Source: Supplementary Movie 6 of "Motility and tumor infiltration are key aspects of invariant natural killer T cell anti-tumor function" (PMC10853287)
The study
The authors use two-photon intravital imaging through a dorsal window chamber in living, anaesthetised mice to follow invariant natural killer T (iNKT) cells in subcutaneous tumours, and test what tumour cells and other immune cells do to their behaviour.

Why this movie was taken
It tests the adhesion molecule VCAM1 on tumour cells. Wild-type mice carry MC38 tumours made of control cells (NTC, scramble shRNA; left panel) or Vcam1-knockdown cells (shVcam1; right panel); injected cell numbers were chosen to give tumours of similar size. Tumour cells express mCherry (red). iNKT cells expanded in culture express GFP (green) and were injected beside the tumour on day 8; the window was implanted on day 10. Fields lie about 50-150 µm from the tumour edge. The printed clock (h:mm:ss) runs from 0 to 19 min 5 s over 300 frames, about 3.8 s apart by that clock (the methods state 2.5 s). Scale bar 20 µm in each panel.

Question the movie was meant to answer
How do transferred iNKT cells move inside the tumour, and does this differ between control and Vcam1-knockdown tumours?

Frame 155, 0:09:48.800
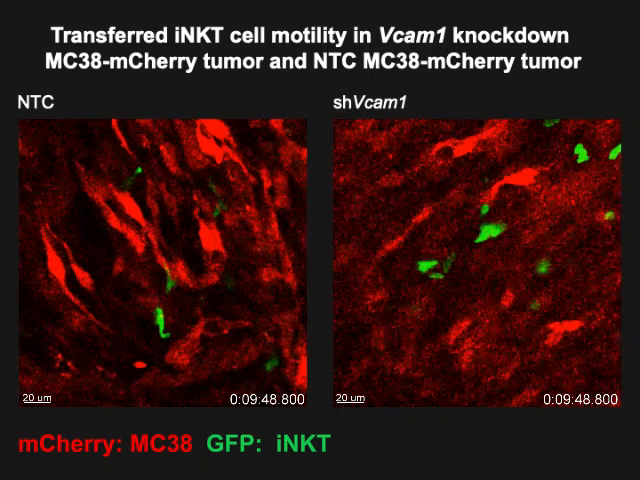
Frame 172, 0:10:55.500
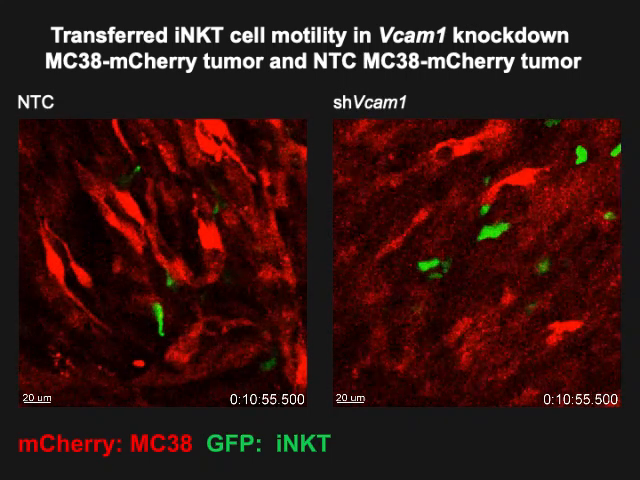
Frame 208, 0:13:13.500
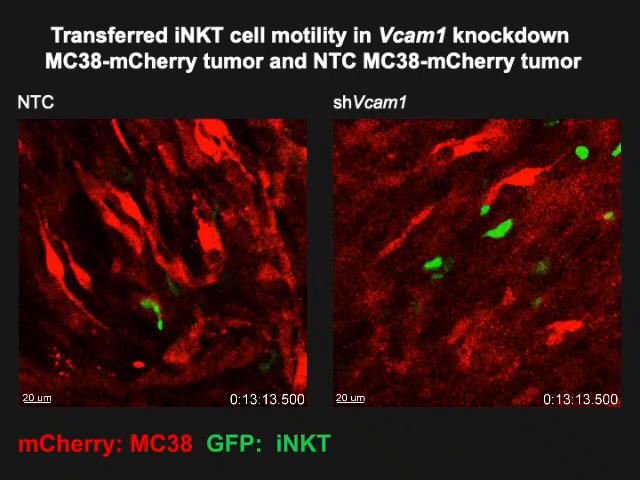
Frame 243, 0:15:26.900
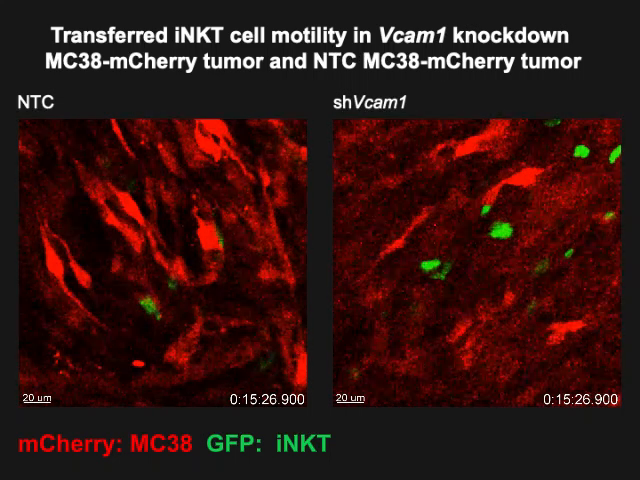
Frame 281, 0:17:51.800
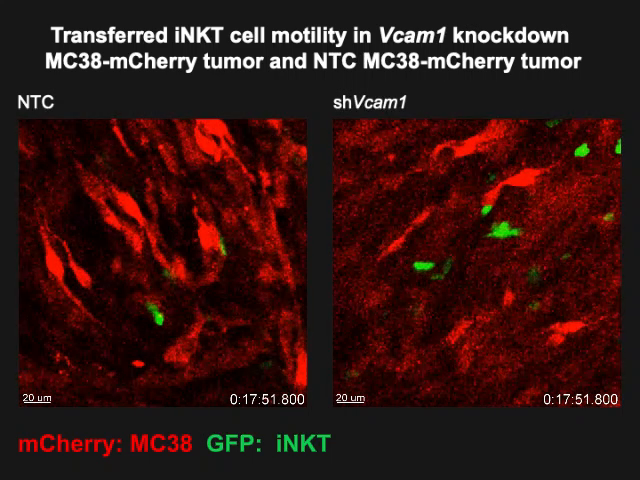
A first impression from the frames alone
Two control iNKT cells approach head-on, dim together, then both reverse and move apart. Seen: the central cell crept down toward the hooked cell while the hooked cell uncurled and pushed up toward it. They came close around frames 172-243. Between frames 243 and 281 both changed direction: the central cell went back about 9 µm along its tumour cell, and the hooked cell moved about 9 µm down with its former rear leading. The notes record the two reversals separately. Inference: paired reversal after a close approach resembles contact repulsion or contact inhibition of locomotion between T cells, or a shared obstacle in the gap. The knockdown pair does the opposite and stays together after meeting, so homotypic encounters may end in different ways. This is one encounter, and actual touching is not resolved.

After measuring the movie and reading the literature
Two tumour T cells reverse without visible contact
Two immune cells in a mouse tumour crept towards each other and later drew apart, but their visible edges stayed about 10 micrometres apart, and this single encounter gives no good evidence that they repelled each other.

What could not be tested comes first. Depth at closest approach needs raw z-slices, which are not supplied. I did not count paired reversals in other encounters. The test I could run, turning near neighbours against turning alone, did not settle the matter. The finding rests on one encounter in one field.

Two control iNKT cells do converge and later separate. Their visible edge gap fell from 36 µm to about 10 µm at frame 160, then widened to 13-15 µm and finally 22 µm. Visible contact never occurred, and the minimum came before the interval first named. The hooked cell advanced for about five more minutes, its front bending up-left into a dim red haze. Its body turned at frame 237 and it went back about 10 µm, old rear leading. That reversal is real. The cell had made a smaller turn at frame 52, with the central cell 32 µm away.

The central cell's reversal is only apparent. It was fading before frame 100 and reached about 2% of its first signal by frame 271. A lower patch then faded where it stood while an upper patch brightened. This suggests a change of depth; a second cell is possible.

Several measurements go against my reading. The central tip pulled back about 4.5 µm just after the minimum gap, then re-extended. The later changes of direction fall within about two minutes of each other. Over twelve panels, 31 of 57 sharp turns had a neighbour within 16 µm; allowing for exposure, the rate ratio is 1.29 (0.77-2.18). With a stricter displacement it is 15 of 25 and 1.63 (0.73-3.62). In this control panel the only strict turn is the one in question. A modest neighbour effect is therefore not excluded. The tracker also missed the frame-52 turn, and of two isolated candidates viewed, one was convincing: a Movie 5 control cell turning twice with neighbours 36-44 µm away.

Fig 4 and the text report trajectories, displacement and velocity, not encounters. The nearest paper opened describes CD8 T cells in human ovarian tumours retracing their paths between close collagen fibres (PMC4600956). Only the cell type and setting are left as new.

My reading, at about 75%: one cell's own reversal overlapping with another's change of depth. The reversal and gap are seen; cause, confinement and depth are inferred. Repulsion is unsupported rather than disproved.

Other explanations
Shared obstacle in the gap: dim tumour cell, matrix or unlabelled cell (about 12%). For: the hooked front enters a dim red haze before turning. Against: the two fronts stop 10-15 µm apart, at different times; no obstacle resolved. Untested.
Contact repulsion between iNKT cells (about 5%). For: opposite retreat, about 2 min apart; brief pull-back of the central tip at the minimum gap; rate ratios above 1, though not significant. Against: visible gap of at least 10 µm, hooked turn about 5 min after the minimum, earlier turn with the central cell far off. Hidden out-of-plane contact is not excluded.
Field drift or focus shift (about 2%): drift at most 1.5 µm; tumour landmarks look alike by eye.
Other or unresolved (about 6%).
Separately, within any of these, a second cell may have come into view at the upper position after frame 270 (about 15%).

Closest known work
Nearest, opened: PMC4600956. Resident CD8 T cells in human ovarian tumour slices go back and forth between close collagen fibres, pausing and repolarising, in 20-40% of motile tracks in four of nine tumours; the authors propose space restriction. Same: axis-aligned reversal within about 20 min, no partner needed. Differs: CD8 not iNKT, human slices not living mouse, collagen imaged. What is left as new is only the cell type and setting, in one clear cell here plus one in Movie 5.
PMC4438604 (opened): liver iNKT cells crawl without directional bias at about 10 µm/min; no encounters in the passages read.
PMC6510777 (opened): T cells packed in microchannels, short-range interaction; cites brief T-T contacts in lymph nodes.
PMC4398973 (abstract only): Drosophila hemocytes collide and repel; collision is not seen here.
PMC7153896 (abstract only): cells reverse at microlane ends.

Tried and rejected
Drift as the cause: at most about 2 px. Edge gap at three thresholds: minimum of about 10 µm stable. Kymograph and two-box intensities: fading below and brightening above, not a clear backward slide. Reversal counts in 12 panels at two settings: no significant neighbour effect, but estimates above 1; most events were not checked by eye and crowded panels may give false turns. Movie 1 isolated candidate rejected after viewing. Knockdown pair staying together: two cells merge in stills from about frame 120, but one pair per arm supports no comparison.

